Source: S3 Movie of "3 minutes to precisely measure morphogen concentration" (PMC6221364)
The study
The authors film transcription live in young syncytial Drosophila embryos, using a reporter driven by about 750 bp of the promoter region of hunchback (hb), a target of the Bicoid morphogen. Nascent RNA carries MS2 loops that are bound by MCP-GFP.

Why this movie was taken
It shows a redesigned reporter, hb-MS2ΔZelda, in which putative binding sites for the transcription factor Zelda in the MS2 cassette were mutated. The embryo is otherwise wild-type. Green is MCP-GFP; bright green spots inside nuclei mark reporter loci with nascent RNA. Red is Nup-RFP, at the nuclear envelope. Single panel, a maximum projection of a confocal stack (about 30 planes, 0.5 µm apart), at about 25°C. Anterior is left; the field covers -25% to 25% of embryo length (0 is the middle). The printed clock runs from 0 to 38 min 56 s, about 13 s per distinct frame. Scale bar 10 µm. The caption does not state which nuclear cycles are covered.

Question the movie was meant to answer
Where along the anterior-posterior axis, and when, is the reporter transcribed?

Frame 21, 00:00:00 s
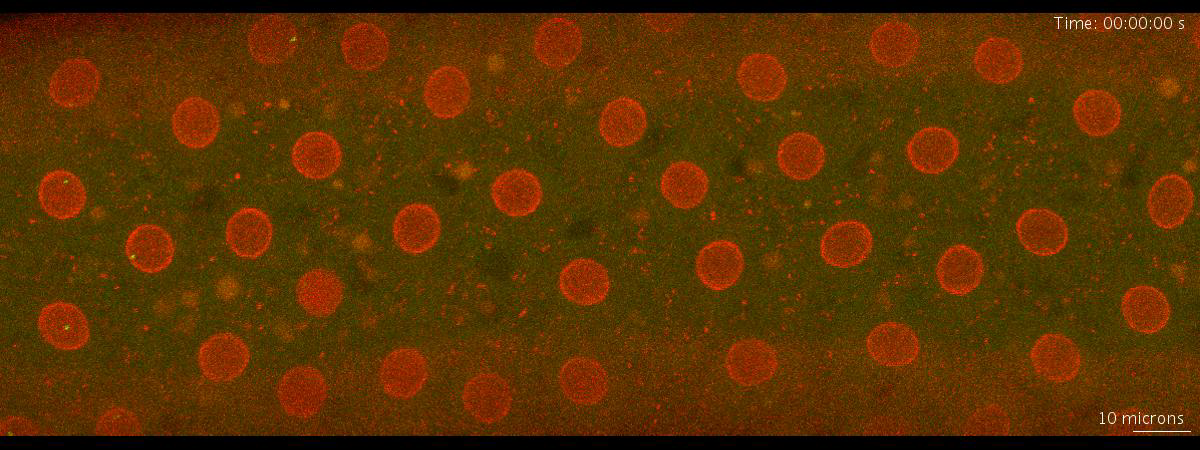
The embryo is a syncytium: its nuclei share one cytoplasm and divide in rapid, nearly synchronous cycles. Bicoid protein, translated from maternal mRNA at the anterior pole, forms a gradient declining posteriorly, and nuclei read its concentration through promoters such as hb. Each interphase leaves only minutes to restart transcription, because mitosis aborts unfinished transcripts. Zelda is a maternal pioneer factor that opens chromatin early, so stray Zelda sites in the MS2 cassette could switch on the reporter where Bicoid alone would not. With those sites mutated, the movie tests where and when the hb promoter region itself drives expression. The embryo still has Zelda, and the hb P2 promoter has Zelda sites of its own (PMC8975551), so not all Zelda input need be gone.

The nuclei are now in interphase: Nup-RFP outlines closed, round envelopes about 8 µm across. Their wide spacing suggests an early cycle, probably 10 or 11. Cytoplasmic Nup-RFP puncta are probably annulate lamellae, the stored pore scaffolds that fly embryos feed into growing envelopes during interphase (PMC4967450).

Transcription is just detectable. MCP-GFP marks single loci with nascent RNA in about four nuclei, all in the anterior quarter of the field, while their neighbours and the posterior nuclei show none. That fits activation at higher Bicoid, but one time point cannot separate a spatial limit from later onset elsewhere.

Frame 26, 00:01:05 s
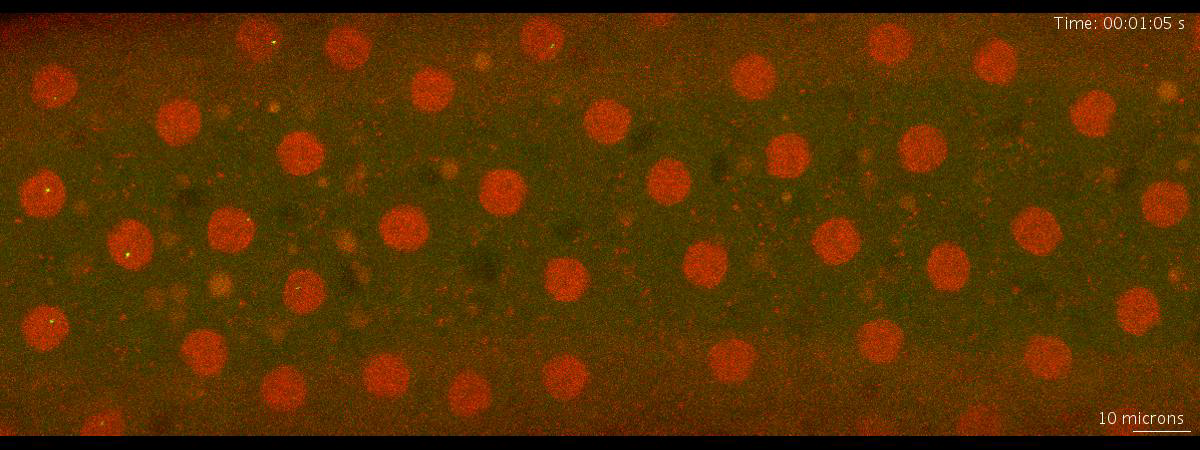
The nuclei are entering mitosis. Within about 40 s nearly every Nup-RFP rim dissolves into a diffuse signal filling the nucleus, which then shrinks slightly and turns angular, while cytoplasmic Nup-RFP puncta thin out. Rising mitotic kinase activity probably releases nucleoporins from pore complexes and from the cytoplasmic stores. The Nup-RFP stays confined rather than spreading, as expected if envelope membrane persists around the forming spindle, known from other fly embryo work. Rims fade slightly earlier in many anterior nuclei than posterior ones, hinting at a mitotic wave. So the first frame caught the end of an interphase, not its middle.

Transcription has not yet shut off. MCP-GFP spots brighten in several anterior nuclei, and faint new ones raise the count to about eight or nine, reaching almost mid-embryo. The earlier anterior-quarter limit therefore partly reflected later onset; posterior nuclei remain silent. These late starters probably have little time before condensation stops polymerase.

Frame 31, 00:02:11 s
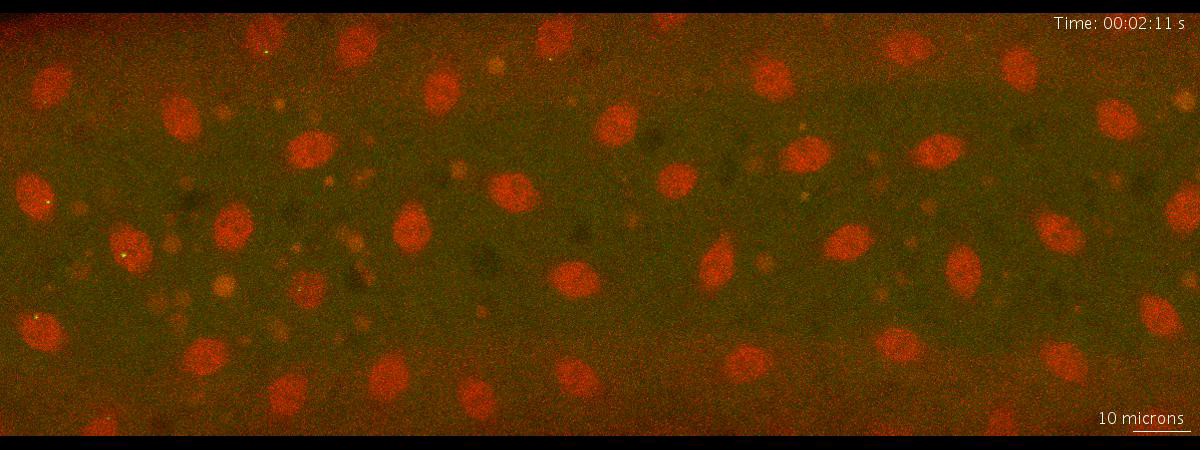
The nuclei have moved from prophase into a metaphase-like stage, each building its own spindle in the shared cytoplasm. From about 1:31 the round Nup-RFP domains stretch into lemon shapes with tapered ends, their long axes lying along the embryo surface in varied directions. In some, a darker band crosses the middle, probably chromosomes aligned on the metaphase plate and excluding soluble Nup-RFP. The signal still keeps to the spindle region, supporting persistent surrounding membrane, while most cytoplasmic puncta have gone, consistent with continued disassembly of nucleoporin stores. Elongation shows no clear anterior lead, which weakens the earlier hint of a mitotic wave.

Transcription is winding down. The faintest MCP-GFP spots have disappeared, but roughly five to seven anterior spindles keep one, mostly dimmer, and no posterior nucleus gains any. The survivors probably carry nascent RNA not yet finished or released from condensed chromosomes, rather than fresh initiation. None has reached anaphase.

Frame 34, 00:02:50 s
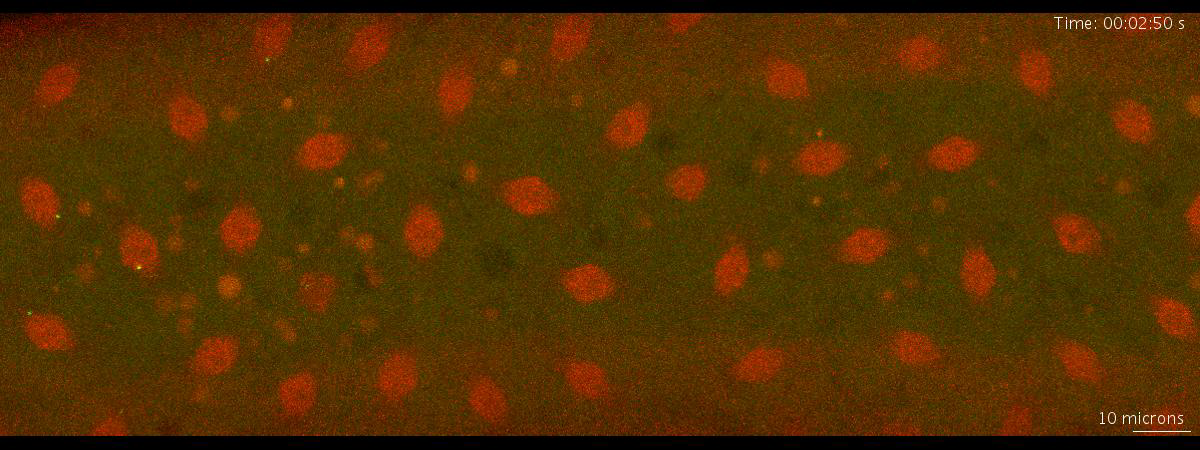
The spindles hold in metaphase through these 39 s: each Nup-RFP domain stays lemon-shaped and undivided, with slightly sharper tips, and none shows anaphase separation. This pause probably reflects the spindle checkpoint waiting for all chromosomes to attach. Nup-RFP still concentrates in the spindle region, so its surrounding membrane remains at least a partial barrier.

Reporter signal keeps falling, to about four clear MCP-GFP spots, all anterior; posterior nuclei stay silent. The remaining spots have shifted about 2 µm relative to their own spindles, and now sit at the edge or just outside, two of them near a spindle tip. That weakens my earlier suggestion that the survivors carry RNA still attached to chromosomes, at least for these. Released clusters of MS2 RNA could be escaping, perhaps through the polar openings known in fly embryonic spindle envelopes, although loci on peripheral chromosome arms could explain the edge spots. Either way, these are leftovers of the previous interphase, not new activation.

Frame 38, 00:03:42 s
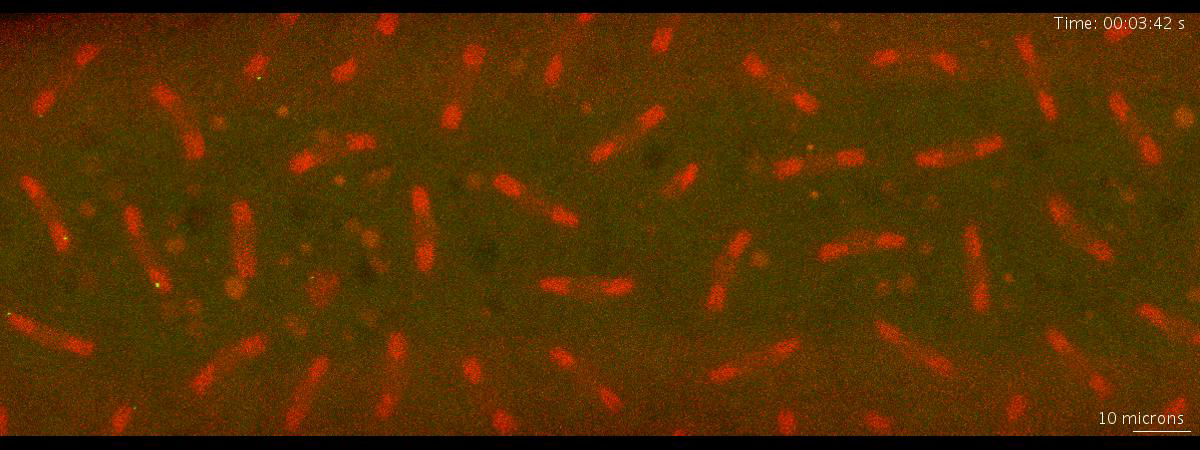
The nuclei are dividing, going from metaphase to a late-anaphase or early-telophase state in under a minute. The checkpoint has evidently been satisfied, probably releasing the anaphase-promoting complex to destroy securin and cyclin B. After a slow start, each Nup-RFP domain stretches from about 9 to 15 µm, mostly between 3:03 and 3:29, then becomes a dumbbell. Nup-RFP brightens at both ends and thins between them, so nucleoporins are probably returning to the separated chromosomes as mitotic kinase activity falls, though closed rims have not reappeared. The change is nearly synchronous, with no clear anterior lead.

No new transcription is visible. Three or four anterior MCP-GFP spots persist, each carried about 4 µm outward with one daughter. This weakens my idea that the RNA had escaped freely: it probably remains tethered near a pole or on chromatin. Its presence in only one daughter, often at the leading end, makes leftover RNA likelier than restarted sister loci.

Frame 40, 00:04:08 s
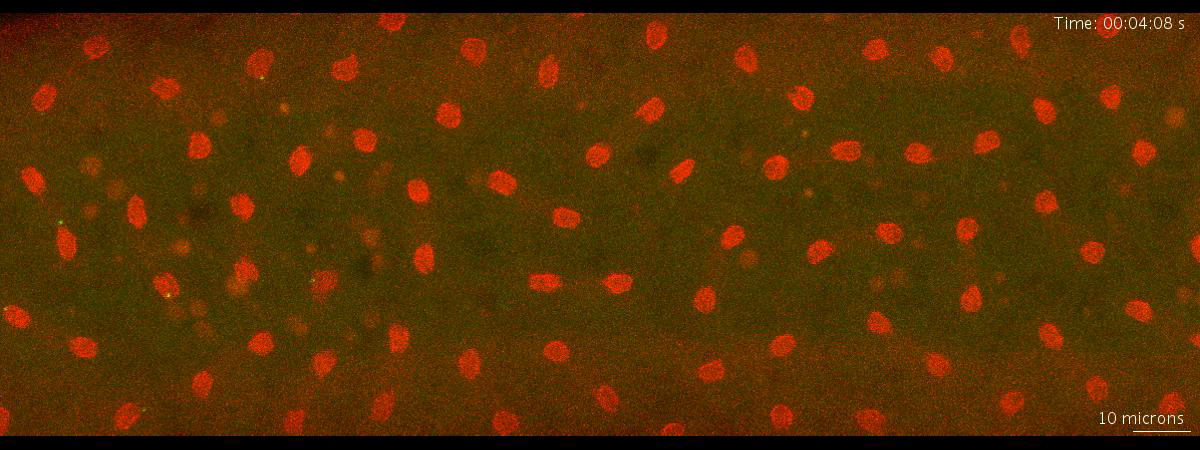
The nuclei are completing telophase: each division has become two separate, compact daughters about 4 µm across. The Nup-RFP link between sisters fades to a faint strand or vanishes within 26 s, while the signal concentrates in the daughters. Nucleoporins are therefore probably being recruited to new envelopes around decondensing chromosomes as mitotic phosphorylation is reversed, leaving the old spindle envelope to break down between them. No clear rims or interphase-sized nuclei are visible yet. Sisters move apart only another 1 to 2 µm, so chromosome separation is nearly over, again without an anterior lead.

No new transcription is evident. The few remaining MCP-GFP spots are all anterior and lie at or beyond daughter edges; one moves from a daughter's inner edge into the space facing its sister. This weakens my earlier idea of chromatin or pole tethering, at least for that spot: it is probably leftover RNA being excluded as the daughter nucleus reseals. Posterior daughters remain silent.

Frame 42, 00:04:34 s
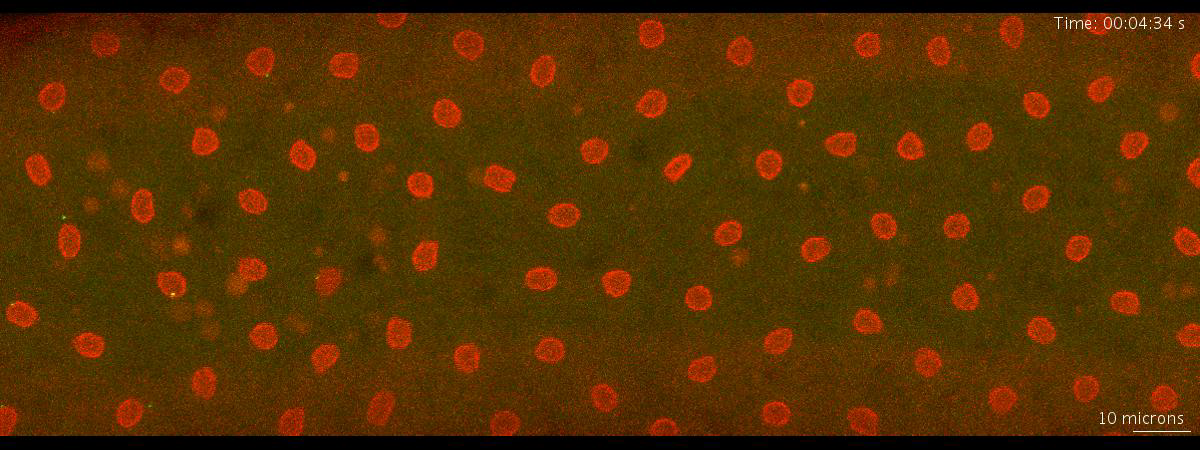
The daughter nuclei are rebuilding their envelopes and entering a new interphase. Within 26 s, Nup-RFP goes from an even fill to a visible rim in most daughters at all positions, mainly in the last 13 s, while they swell from about 4 to 5 µm and become rounder. Nucleoporins are therefore probably assembling into pores on sealing membrane, and restarted import, together with chromatin decondensation, would drive the swelling. Bicoid must also re-enter each nucleus, as known from other work, before hb can be activated again.

Sister separation has nearly ended, but the nuclear layer now converges on a region ahead of mid-embryo: nuclei near the anterior edge move about 1 µm posteriorly, mid-embryo nuclei up to 1 µm anteriorly, and the most posterior ones nearly 2 µm anteriorly. This is probably a bulk cytoplasmic flow at mitotic exit.

Transcription has not visibly restarted. The few MCP-GFP spots remain anterior and at or outside the new rims; one, clearly cytoplasmic, drifts along with its neighbouring nucleus. This supports leftover RNA excluded during resealing, although edge spots could still touch chromatin.

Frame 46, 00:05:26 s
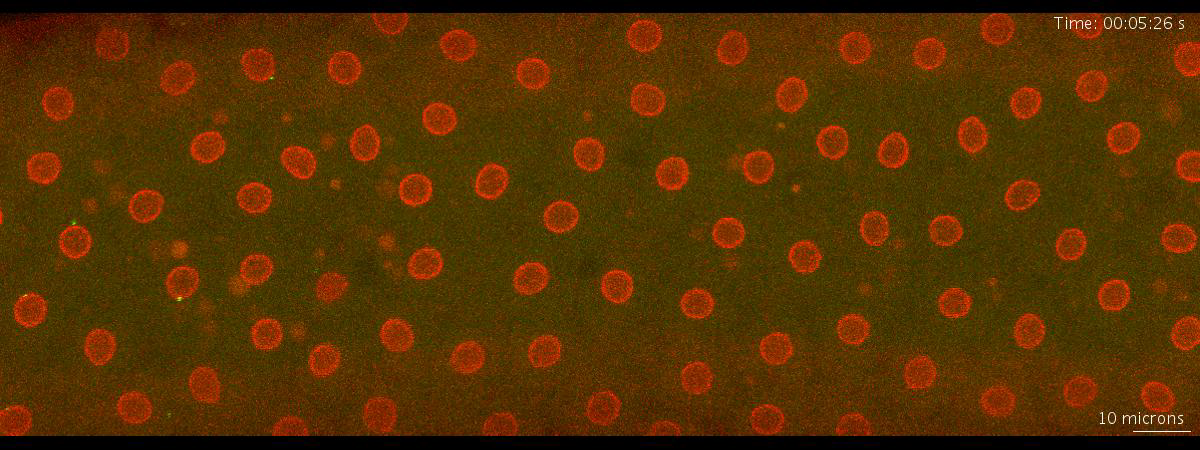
The daughter nuclei are moving from envelope resealing into early interphase, growing steadily without yet visibly restarting the reporter. Over 52 s nearly all of them swell from about 5 to nearly 6 µm across, roughly half again in volume if spherical. Angular or pointed outlines round up, while Nup-RFP sharpens into continuous rims and fades inside. Pores are probably maturing, with import and chromatin decondensation inflating the nuclei. Growth looks similar along the axis, so a difference in nuclear rebuilding would not readily explain posterior silence. One anterior nucleus stays dim and poorly rimmed, perhaps lying deeper or reforming abnormally.

The layer keeps converging on the anterior half: nuclei near the anterior edge move another 1 µm posteriorly, while mid-embryo and posterior nuclei move about 1 to 2 µm anteriorly, supporting a bulk flow.

No clear new MCP-GFP spot appears inside a nucleus. The few anterior spots remain at or outside rims, and one drifts about 3 µm, farther than its neighbouring nucleus. At least that spot is therefore probably untethered RNA from the previous cycle; edge spots remain ambiguous.

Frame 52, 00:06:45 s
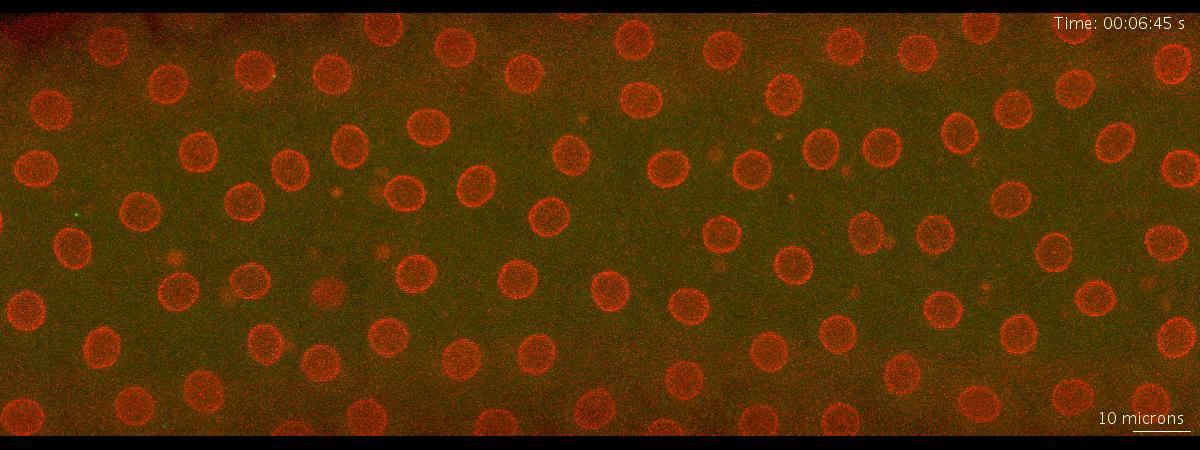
The nuclei are still in early interphase, inflating before any visible reporter restart. Over 79 s they grow from about 6 to 7 µm across along the whole axis, approaching the roughly 8 µm of the previous cycle. Nup-RFP rims stay continuous but look fainter, perhaps because the envelope expands faster than pores are added, though bleaching could contribute. Continued import should be bringing Bicoid and the transcription machinery back inside, though neither is labelled here.

The convergent flow has ended: nuclei now mostly drift anteriorly, by about 2 µm in the posterior half but 1 µm or so near the anterior edge, perhaps as the mitotic-exit displacement relaxes. The dim anterior nucleus has become a blurred, rimless disc, favouring a nucleus sinking inward, possibly after a faulty division.

No nucleus gains a lasting MCP-GFP spot. Instead, the leftovers leave. A bright spot that had sat on one nucleus's rim separates from it between about 5:39 and 5:52, lies some 2 µm out in the cytoplasm by 6:05, and is gone by 6:18; another moves steadily away from the dim nucleus, and one earlier cytoplasmic spot persists. Rim position therefore does not mean attachment to the gene: these are probably clusters of MS2 RNA from the last cycle dispersing or degrading. About two minutes after the rims re-formed, silence anteriorly as well as posteriorly says nothing yet about the expression boundary.

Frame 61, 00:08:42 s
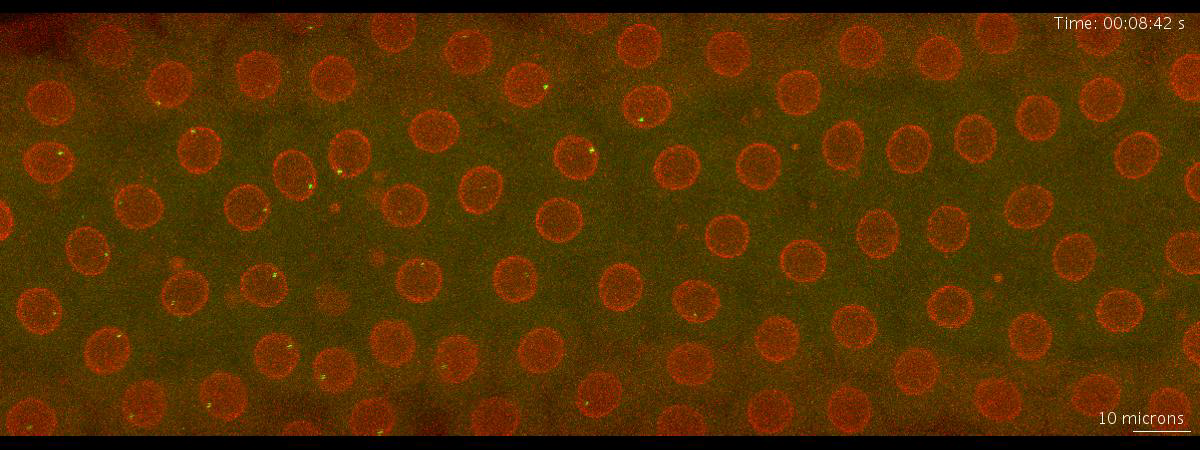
The anterior nuclei have restarted the reporter. The first convincing MCP-GFP spots appear in a few nuclei near 7:24, a little over two and a half minutes after rims re-formed. About sixteen nuclei have one by 7:50 and nearly thirty by 8:42, while early spots also brighten. Bicoid must re-enter, bind hb and recruit polymerase, and enough MS2 RNA must accumulate to be seen, which probably accounts for the lag. Most active nuclei show one spot, often near the rim, consistent with a single reporter locus.

Activation does not sweep strictly from anterior to posterior: some early nuclei lie close to mid-embryo while others farther forward remain silent. This suggests chance variation in onset. The rearmost active nucleus lies about 4% of embryo length behind the middle, and every nucleus beyond remains silent although they swell similarly, from 7 to about 8 µm. That favours a spatial limit, probably low Bicoid, over delayed nuclear rebuilding, but late onset remains possible.

Posterior nuclei drift back posteriorly by 2–4 µm, and the old cytoplasmic spot is no longer evident.

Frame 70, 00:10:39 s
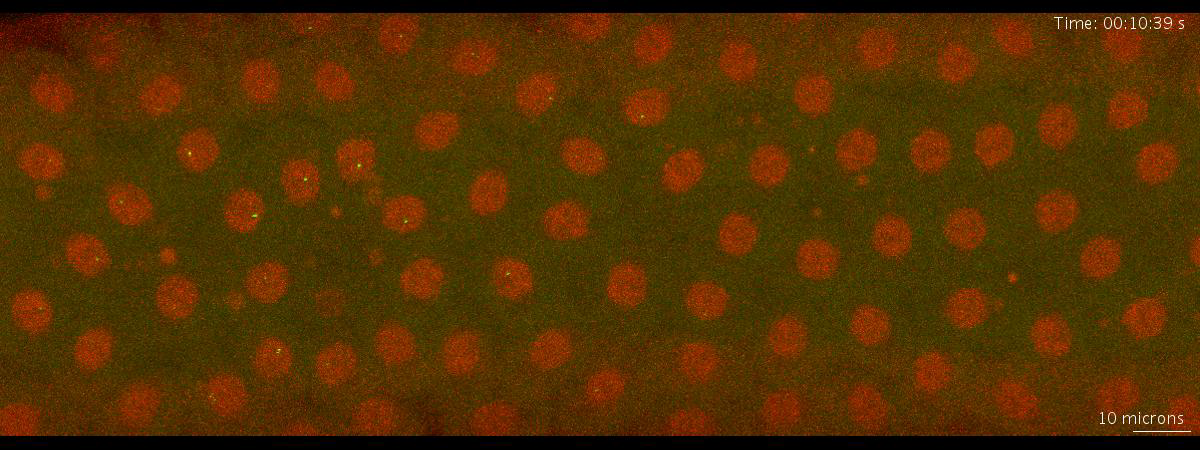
Anterior nuclei reach peak reporter activity, then the next mitosis cuts it short. By about 9:21 to 9:34 roughly thirty nuclei carry an MCP-GFP spot, hardly more than at 8:42, but the spots are brighter, so polymerases are probably still accumulating on loci already switched on. The active zone does not spread back: its rearmost clear spot stays about 4% of embryo length behind the middle. Posterior nuclei ended the whole interphase silent at a similar size, so delayed rebuilding is an unlikely cause, though so short a window could still hide slow activation at low Bicoid.

Between about 9:21 and 10:00 Nup-RFP rims dissolve along the whole axis, the most anterior nuclei leading the most posterior by about one frame, and nuclei then shrink from about 8 to 7 µm. Mitotic kinases are probably dismantling pores again. Spots dim and thin out to under twenty, and several shift from the rim inward, as expected if condensing chromosomes pull loci from the envelope and stop polymerase.

Rim loss recurs after almost nine minutes, consistent with cycle 11 ending, and the reporter was visible for only the last two to three.

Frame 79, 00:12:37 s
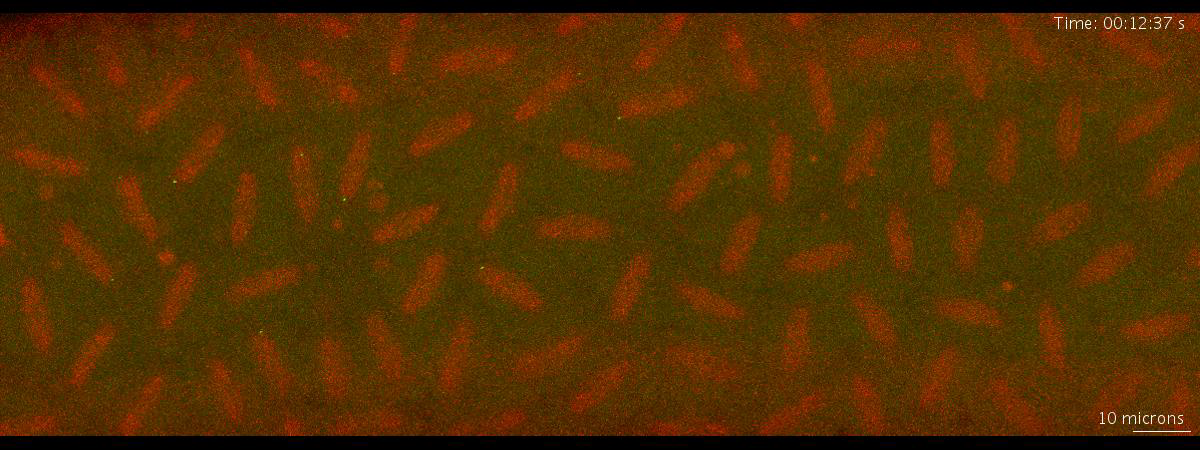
The nuclei pass through metaphase and enter anaphase of their second division in this movie. By about 11:19 the round Nup-RFP domains have become lemon-shaped spindle regions. They then hold nearly constant until 12:11, probably awaiting complete chromosome attachment. Within the next 26 s they stretch from roughly 8 to 12–13 µm and narrow along the whole axis, as expected when cohesin is cleaved and spindles elongate. Nup-RFP still fills most domains without concentrating at the ends, so nucleoporins have not visibly begun returning to chromosomes. Rim loss to elongation takes about two and a half minutes, much as in the previous division.

Transcription has shut down: MCP-GFP spots fall from under twenty to about six or seven, all faint, mostly at spindle edges or tips. All but one are anterior; the exception sits at the tip of a spindle at mid-embryo. The same placement in the last mitosis supports leftover RNA moved outward with the spindle poles, although loci on trailing or peripheral chromosome arms remain possible. Posterior spindles stay silent.

